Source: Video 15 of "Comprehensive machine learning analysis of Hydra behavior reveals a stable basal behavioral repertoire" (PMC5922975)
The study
The authors film Hydra polyps, extract shape and motion features from 5 s video windows, and use supervised classifiers and an unsupervised two-dimensional map (t-SNE embedding) to sort the windows into behavior types.

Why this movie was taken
It shows example windows that the unsupervised map placed in one and the same region. The map was made from a recording of a Hydra polyp (AEP strain, no treatment stated) kept for 3 days and nights on a 12 h light/12 h dark cycle, between coverslips separated by 100 µm, which constrains movement largely to two dimensions. The animal is bright on a dark background; no fluorescent marker is mentioned for this recording. The layout is a grid of 42 panels (6 rows, 7 columns), each a separate clip, played in parallel. The paper names a body column and tentacles. The printed clock runs from 0.0 to 4.8 s over 25 frames, about 0.2 s apart. No scale bar is given.

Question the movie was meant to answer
What does the polyp do in the clips grouped in this region, and do the clips share a common movement?

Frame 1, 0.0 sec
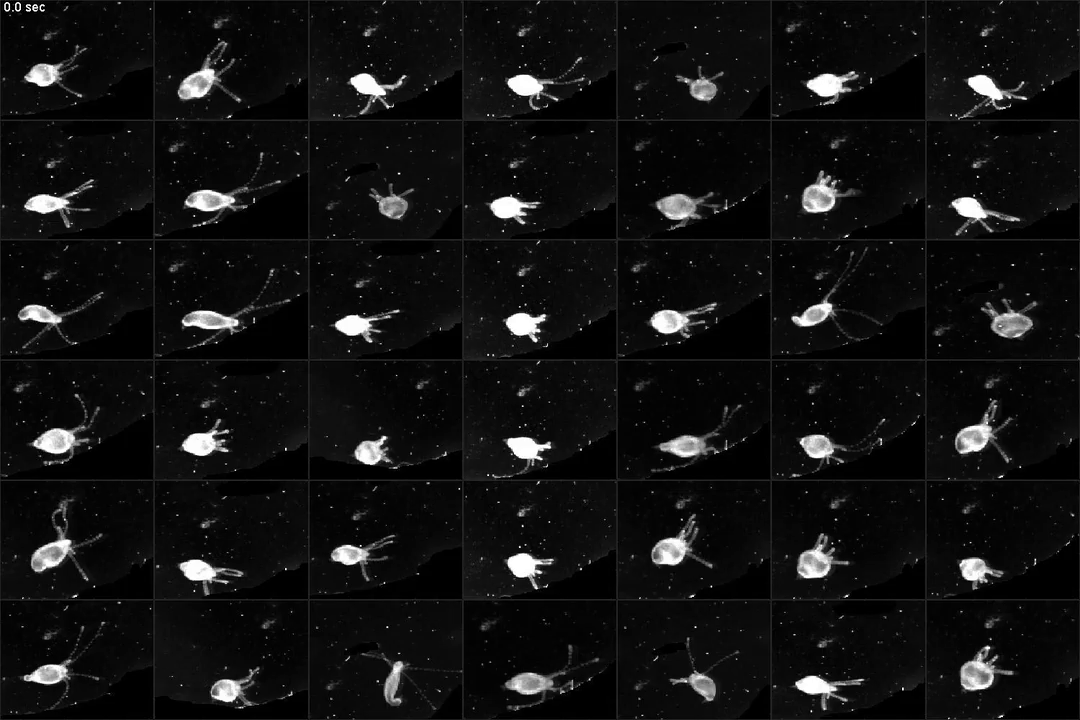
The animal is a Hydra polyp, a two-layered tube with a basal disc at one end and, at the other, a mouth cone ringed by tentacles. In Hydra generally, ectodermal epitheliomuscular cells carry lengthwise muscle processes that shorten the body, while endodermal cells carry mostly circular ones that narrow and lengthen it, working against the fluid in the gut. Separate circuits in the diffuse nerve nets accompany different movements: contraction-burst neurons fire with whole-body contraction, and rhythmic-potential neurons with elongation [PMC7452734]. The experiment asks whether 42 windows, grouped only by shape and motion statistics, capture one shared action of this neuromuscular system.

At the start, most clips catch the polyp with its body column short, from nearly spherical to a stout spindle, suggesting that the longitudinal muscle is shortened or only partly relaxed. A few columns are longer, including a slender, bent one in the bottom row. Tentacle state varies separately: some are short stubs, others long and thin, with a beaded look that probably reflects clusters of stinging cells. Body length and tentacle length therefore need not match at this moment. Brightness does not track how compact the body is (some round columns are among the dimmest), so it should not be read as contraction. A still cannot show whether these columns are contracting, holding or re-extending.

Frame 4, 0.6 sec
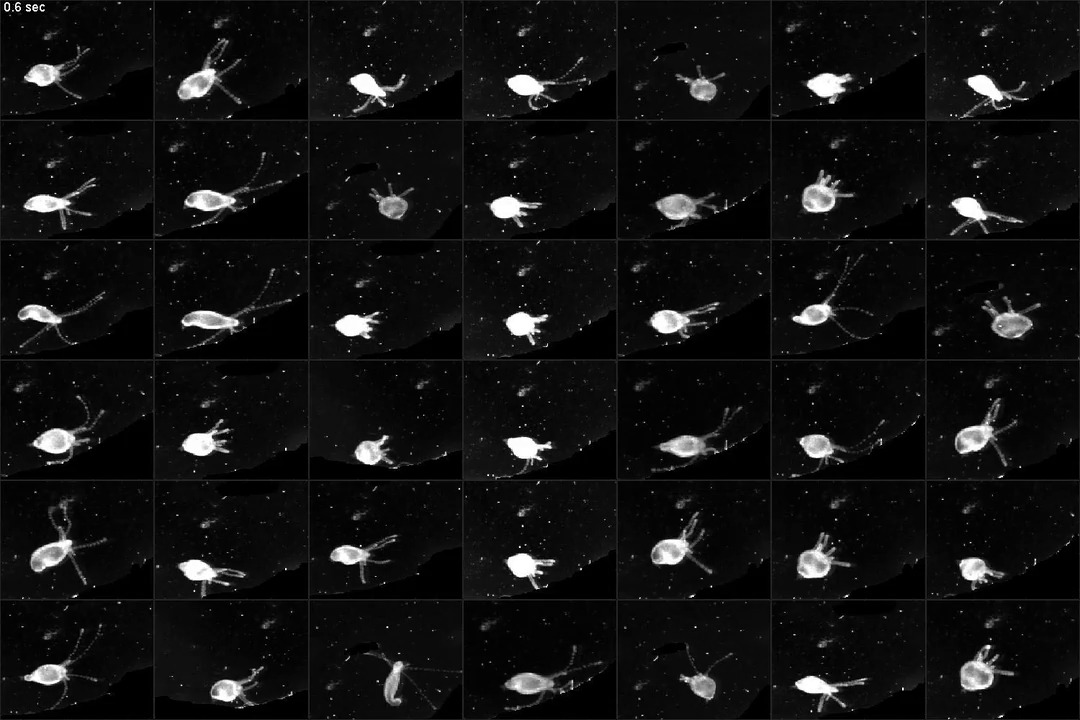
The polyp contracts quickly in four clips. In the compact animal of the third row, third clip, several tentacles shorten together between 0.2 and 0.6 s, losing about half their visible length; the sixth clip of the top row shows a similar retraction. In the bottom row, fifth clip, the column itself shortens by about 12%, mostly from 0.2 to 0.4 s, and becomes rounder as two short tentacles draw in. In the third row, sixth clip, the tail end is pulled in from the first frames, and the column loses about 7% while its long tentacles draw back. Such fast, joint shortening fits active contraction of longitudinal ectodermal muscle, probably triggered by an impulse shared across head and column. In Hydra generally, contraction pulses spread quickly through nerve net and epithelium, but no electrical or calcium signal is recorded here.

Elsewhere, columns change length by only about 1%, although a few, such as the first clip of the second row, are already slightly longer. It is too early to tell holding from slow re-extension.

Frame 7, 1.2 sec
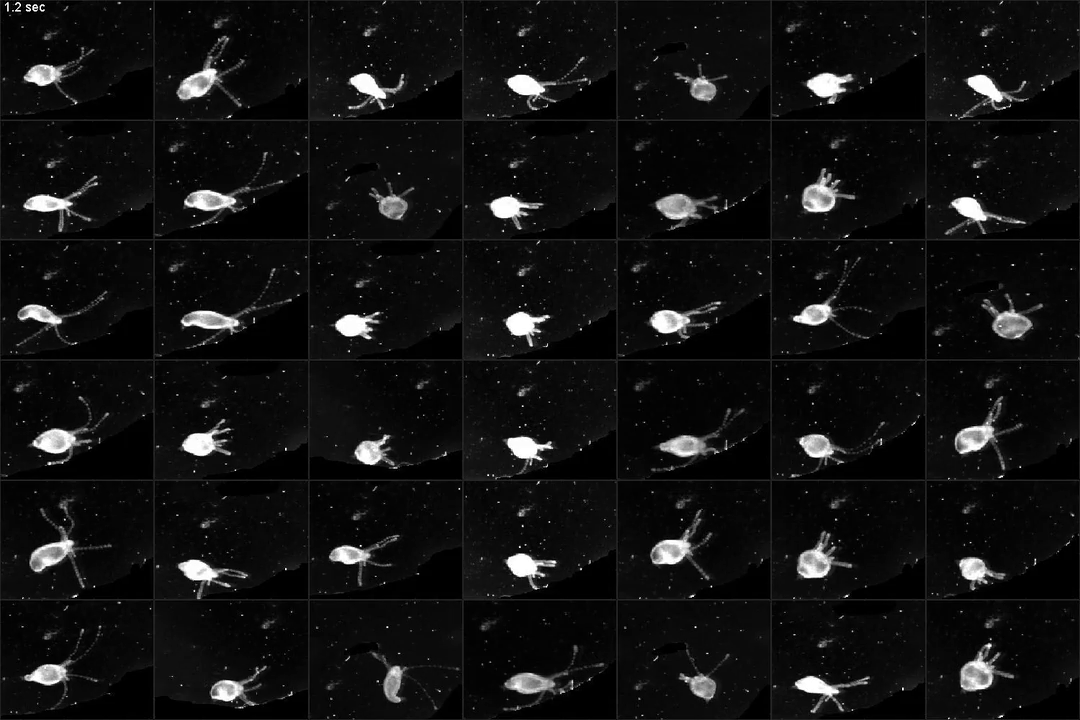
The slender, bent polyp in the bottom row (third clip) now contracts its body column. Mostly between 0.6 and 1.0 s, its head end is drawn toward the foot and the curved tube becomes shorter and stouter, losing roughly a sixth of its visible length. Its two longest tentacles stay extended, while the tentacles on the opposite side begin to shorten. Shortening this fast fits active pull by the column's longitudinal ectodermal muscle, probably a contraction pulse that reaches some tentacles more than others. The polyp in the third row, sixth clip keeps contracting too: its column is now about a tenth shorter than at the start.

Many other clips show the opposite, slower change. Columns in the first clips of the top, second and fifth rows and the last of the bottom row's neighbours, such as its sixth clip, are about 5–7% longer, and tentacles lengthen or straighten in the last clips of the second and fourth rows. Longitudinal muscle relaxing, perhaps with circular muscle squeezing, would do this. The tentacles that retracted earlier have barely recovered, so re-extension is much slower than the pull. Slow extension is becoming a candidate for the shared movement.

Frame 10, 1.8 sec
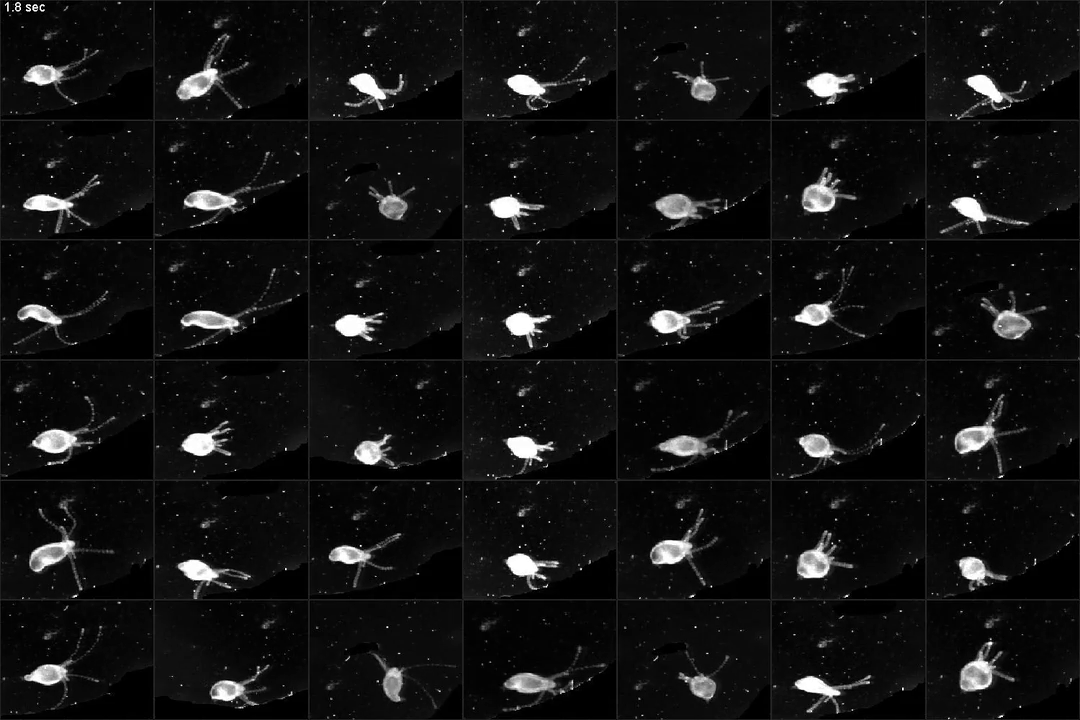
The polyp in most clips is slowly re-extending: leaving out those with a quick contraction, columns are typically about 5% longer than at 0.0 s, and over 10% in the first clips of the top and second rows. The bodies narrow as they lengthen, and their tentacles reach further in the last clips of the second and fourth rows. This pairing fits relaxing longitudinal muscle, perhaps helped by circular muscle squeezing a constant volume of tissue and gut fluid, though neither activity is recorded.

Two clips oppose the trend. In the third row, sixth clip, the paired upper tentacles draw in by nearly a fifth of their visible length, mostly from 1.2 to 1.6 s, while the column, already rounded, shortens only slightly. Bending out of the focal plane could account for some of the tentacle change. In the bottom row, third clip, the contracted column does not simply hold: it loses roughly another tenth of its length, and the tentacles on one side thicken and shorten. In the two clips that began with a tentacle retraction, the tentacles have begun to creep out again.

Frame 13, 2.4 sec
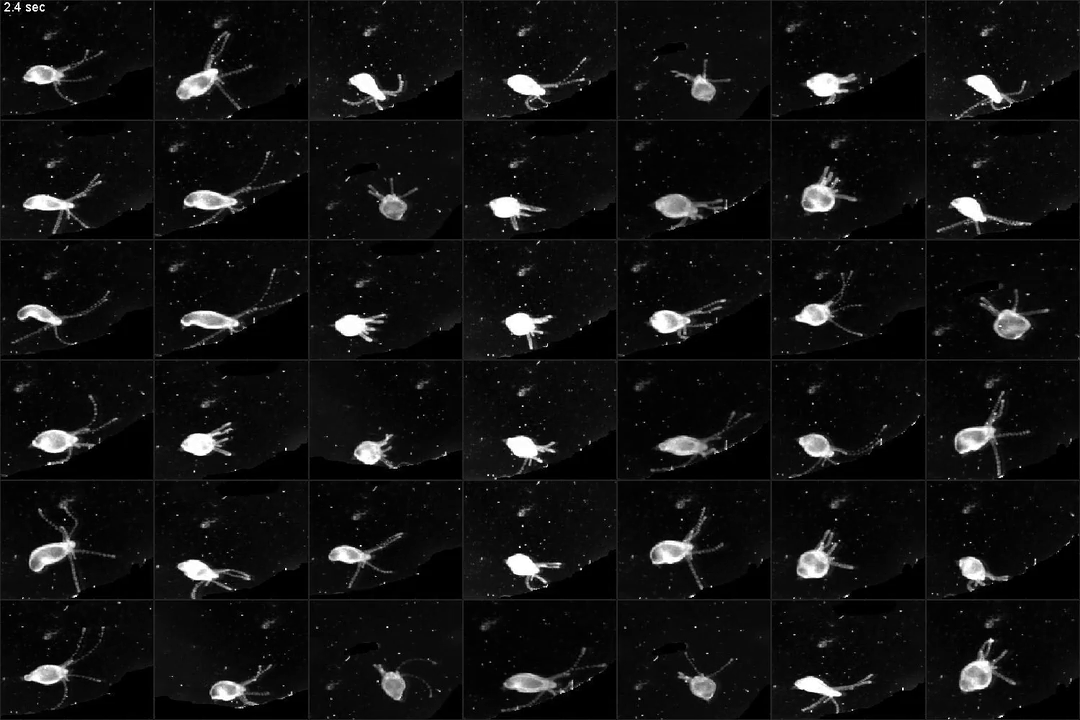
The bent polyp in the bottom row (third clip) contracts its column again, in a distinct second step. Movement peaks between 1.8 and 2.0 s and is nearly over by 2.2 s; the narrow foot end is drawn up and the column becomes a short, rounded body, losing about another seventh of its length and ending roughly a third shorter than at the start. Two quick steps just over a second apart, with no re-extension between them, fit successive pulses in the longitudinal ectodermal muscle, each adding shortening before the last has relaxed. In Hydra generally, contraction bursts ratchet the body down this way. The column widens as it shortens, as a fluid-filled gut would require. The tentacles on one side shrink to stubs, while the long ones opposite curve and reach less far.

Most other clips continue in the opposite direction. By now about half of all columns are at least 5% longer than at 0.0 s, with the first clips of the top and second rows about 17% longer, and tentacles keep lengthening. Slow elongation is therefore the commoner movement, and this contraction the exception.

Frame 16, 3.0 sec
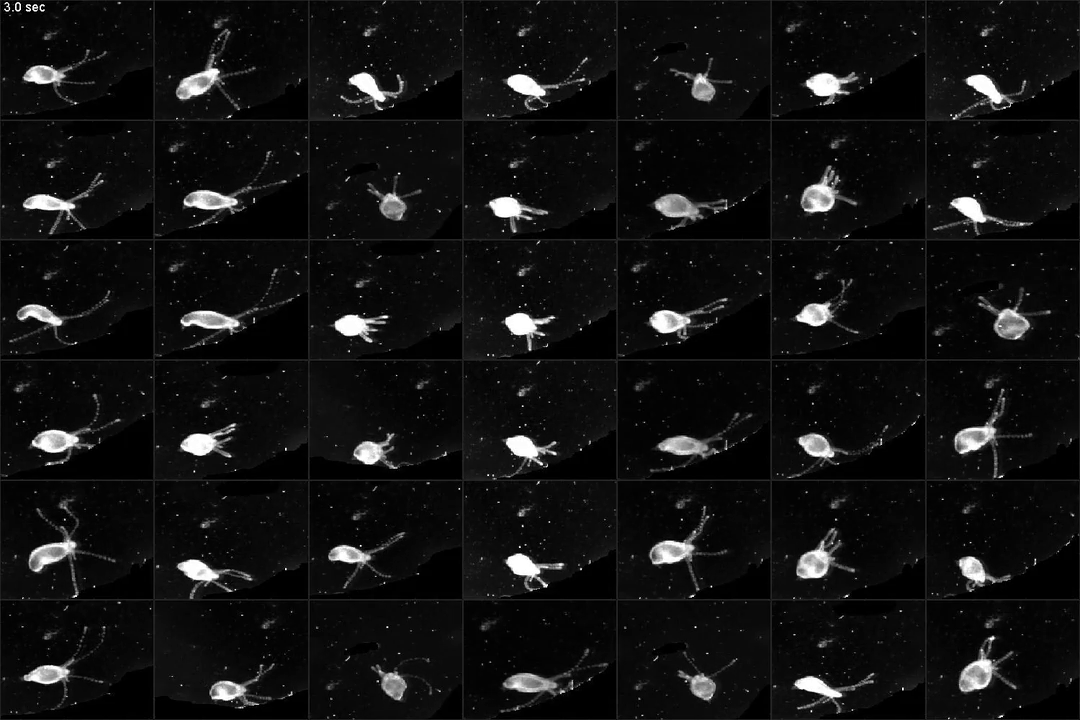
The polyp in most clips keeps re-extending. Columns without a quick contraction are now typically 8–9% longer than at the start, and several round ones change form: in the third row, seventh clip, the body narrows and its head end becomes pointed, and in the fifth row, seventh clip, a near-sphere has become oval. Tentacles lengthen along with them, as in the third row, fifth clip and the second row, fourth clip. Relaxation of longitudinal muscle, perhaps with circular muscle squeezing the gut fluid, would produce this steady, gradual change.

The polyp in the sixth clip of the third row contracts its tentacles again. Its paired upper tentacles draw inward and bend, most abruptly between 2.6 and 3.0 s, while the lower tentacle shortens slightly and the column hardly changes. Coming a little over a second after its earlier contraction, with no clear re-extension between, this probably reflects another pulse in the tentacles' longitudinal muscle; tilting could contribute. The twice-contracted polyp in the bottom row (third clip) remains short, so a contraction can outlast its quick pull while the same process of extension proceeds in other clips.

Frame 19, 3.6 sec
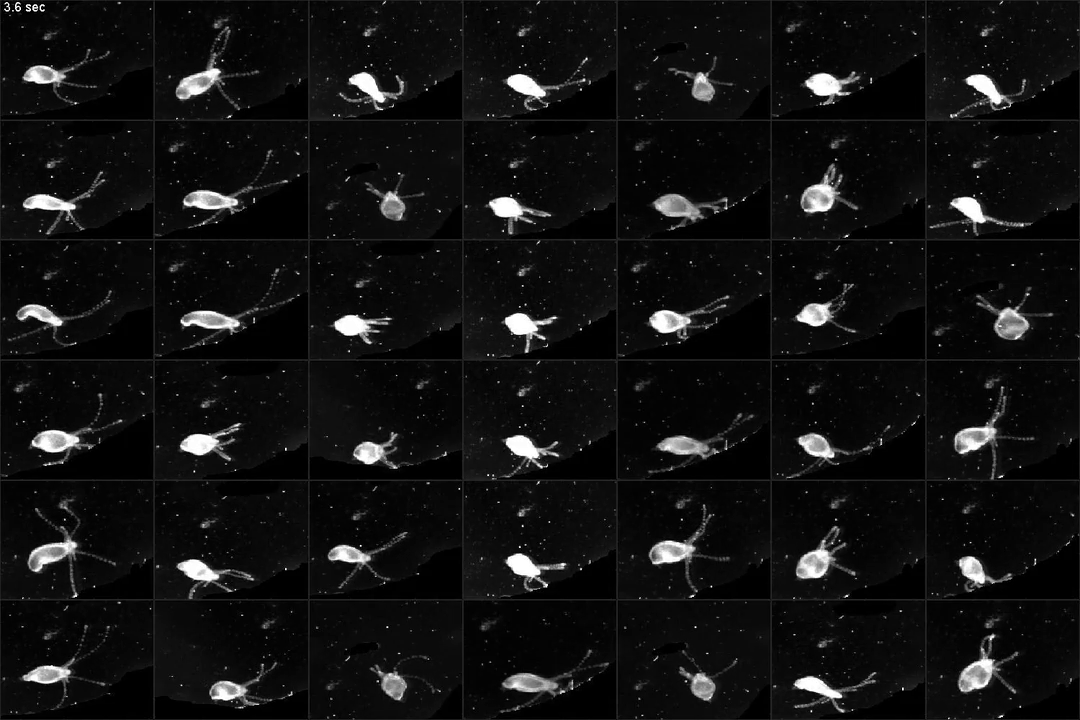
The polyp extends further in most clips, and no clear new contraction starts. Columns without an early contraction are now typically about 12% longer than at 0.0 s and correspondingly narrower, as a body of constant volume must be. In the second row, third clip and the third row, seventh clip, a narrow head cone has emerged from a rounded body. In the second row, fourth clip, the tentacles have lengthened markedly although the column has gained only a few per cent, so tentacle extension can lead or exceed that of the column. Relaxing longitudinal muscle, perhaps with circular muscle active near the head, could explain both.

Contraction is still being held in two clips. The bottom-row polyp (third clip) has kept its short, rounded column for about 1.4 s since its second step, either by lasting muscle tone or because relaxation is too slow to show. In the sixth clip of the third row, the upper tentacles shorten a little more, without another abrupt step, and the column stays compact. In the clips that began with tentacle retraction, both tentacles and column have now largely returned toward their starting lengths.

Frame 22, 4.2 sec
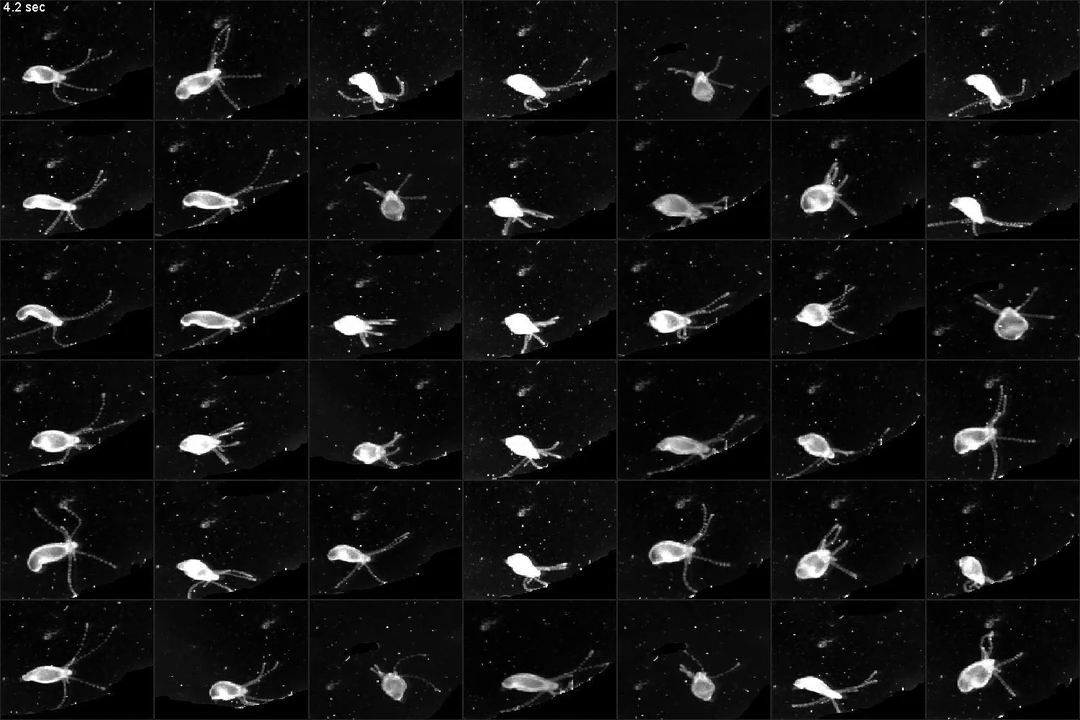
The polyp goes on lengthening in most clips, with no new contraction visible in any of them. Columns without an early contraction are now typically 13% longer than at the start, and about a quarter longer in the first and fifth clips of the second row and the last of the bottom row. Extension has now also taken over in clips that began with a contraction. In the top row, sixth clip and the third row, third clip, the columns exceed their starting length by about 5% or more; the tentacles reach beyond their starting extent in the first of these and almost match it in the second. A retraction completed in about 0.4 s is therefore undone over roughly 4 s, as expected if muscle pulls actively but relaxes slowly.

The bottom-row polyp (third clip) has stayed short for about 2 s since its second step, and the polyp in the sixth clip of the third row keeps its upper tentacles drawn in. These columns have been pulled down further than the others, or perhaps are still being held. Gradual elongation, not a compact posture at rest, is the better common feature.

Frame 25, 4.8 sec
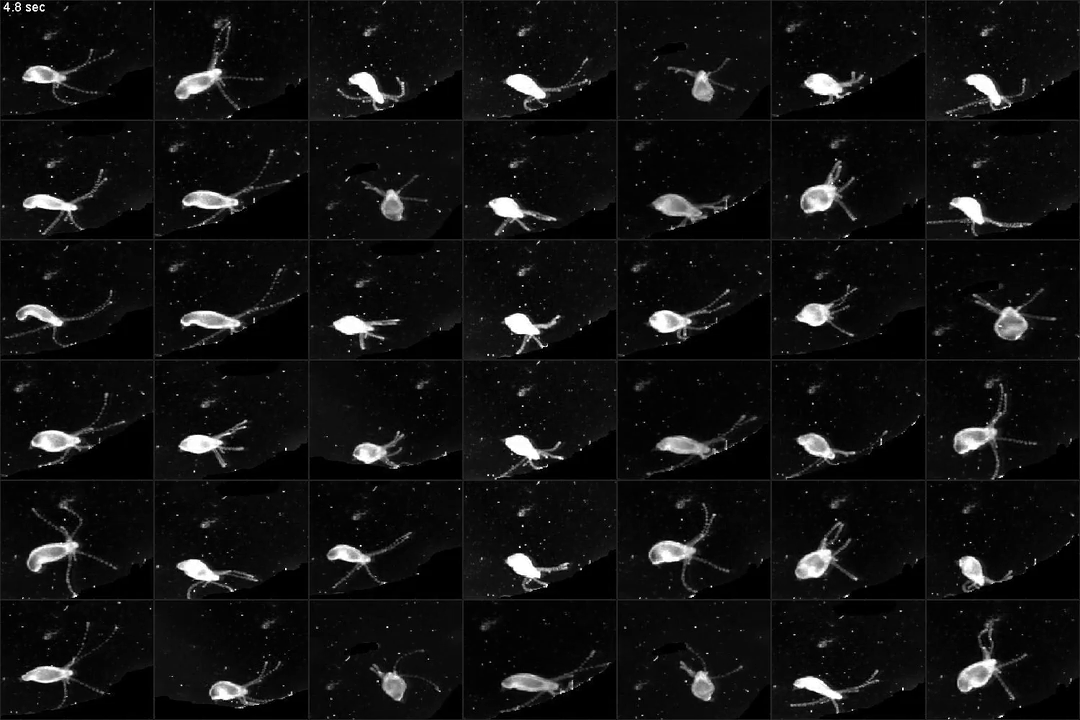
The polyp ends most windows visibly longer than it began them. Columns without an early contraction are typically about 15% longer and an eighth narrower than at 0.0 s, the outline keeping nearly the same area, so tissue and gut fluid are redistributed lengthwise rather than gained. Tentacles lengthen and spread in most clips too. In the second row, third clip, a head cone now stands out from the body, and in the bottom row, fifth clip, which contracted in its first half second, a pointed head end is re-forming although the column is still about a tenth shorter than it was. In the third row, third clip, the retracted tentacles are back to about their first reach on a slightly longer column.

Only two clips end clearly contracted without obvious recovery: the twice-contracted column in the bottom row (third clip), still about a third shorter some 2.6 s after its second step, and the third row, sixth clip. Because the map came from one polyp's recording, the windows are probably one neuromuscular system sampled at different times, and most catch it re-extending from a contracted state. Relaxing longitudinal muscle, perhaps with active circular muscle, fits this; the windows cannot separate the two.

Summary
Hydra changes shape by setting ectodermal lengthwise muscle, which shortens it, against relaxation, endodermal circular muscle and gut fluid, which lengthen it. At 0.0 s most clips catch a short, stout column, probably one polyp sampled at different times. Over the next 4.8 s the column slowly re-extends in most of them: about 34 of 42 columns gain more than 5% in length, typically 14%, and narrow by about 12% while the outline keeps its area. Tentacles lengthen and spread in most clips, and rounded columns become oval, spindle-shaped or pear-shaped. This fits relaxation of lengthwise muscle, perhaps helped by circular muscle; neither activity was recorded.

Quick contractions occur in a few clips. Tentacles shorten by 0.6 s in the third row, third clip, and the top row, sixth clip, then recover. The bottom row, fifth clip shortens its column by about 12% in the first 0.6 s. The bent column in the bottom row, third clip, shortens at about 0.6–1.0 and 1.8–2.0 s, ends about a third shorter and stays so. In the third row, sixth clip, the column shortens early and the upper tentacles lose about half their reach in steps.

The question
Largely yes. Most clips share slow elongation from a contracted or partly contracted state, in column and tentacles together. It is clear in the top row, first and second clips; the second row, first and fifth; the fourth row, second and seventh; the fifth row, fifth to seventh; and the bottom row, sixth and seventh. Already long columns, such as the third row, second clip, gain less, under 10%. The measure that finds this lengthening finds none in the study's clips from the silent region. The clear exceptions are the third row, sixth clip, and the bottom row, third clip, which contract and stay short, and the bottom row, fifth clip, which contracts first and has recovered only partly. Because several clips begin with or contain a contraction, the region probably captures re-extension after or between contractions. Five seconds does not show whether full extension follows. In other work, rhythmic-potential neurons fire during elongation and contraction-burst neurons during contraction [PMC7452734]; which were active here is unknown.

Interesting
1. The head end may re-form before the column lengthens. In the second row, third clip, and the third row, seventh clip, the round body first narrows and a head cone emerges between about 2.4 and 3.6 s. Circular muscle might act first near the head. Confidence is low to moderate, since tilting could mimic it. Side-view imaging with calcium reporters in each epithelial layer would test this.

2. Tentacles can extend far more than the column. In the second row, fourth and seventh clips, they lengthen markedly while the column gains only about 4%, suggesting separately controlled or faster tentacle relaxation. Bending of the seventh clip's column hides some of its lengthening. I am fairly sure of the difference, unsure of its cause. Tracking both lengths over minutes, with nerve-net calcium imaging, would help.

3. Contraction is roughly ten times faster than recovery. The retracted tentacles of the third row, third clip, and the top row, sixth clip, shorten within about 0.4 s and need about 3–4 s to regain their reach, while the bottom row, third clip, pulled down by two steps, shows no clear recovery in 2.6 s. Pulses could ratchet shortening because relaxation is slow. Confidence is moderate, from few cases. Longer windows with muscle calcium imaging could separate lasting activation from passive slow recovery.

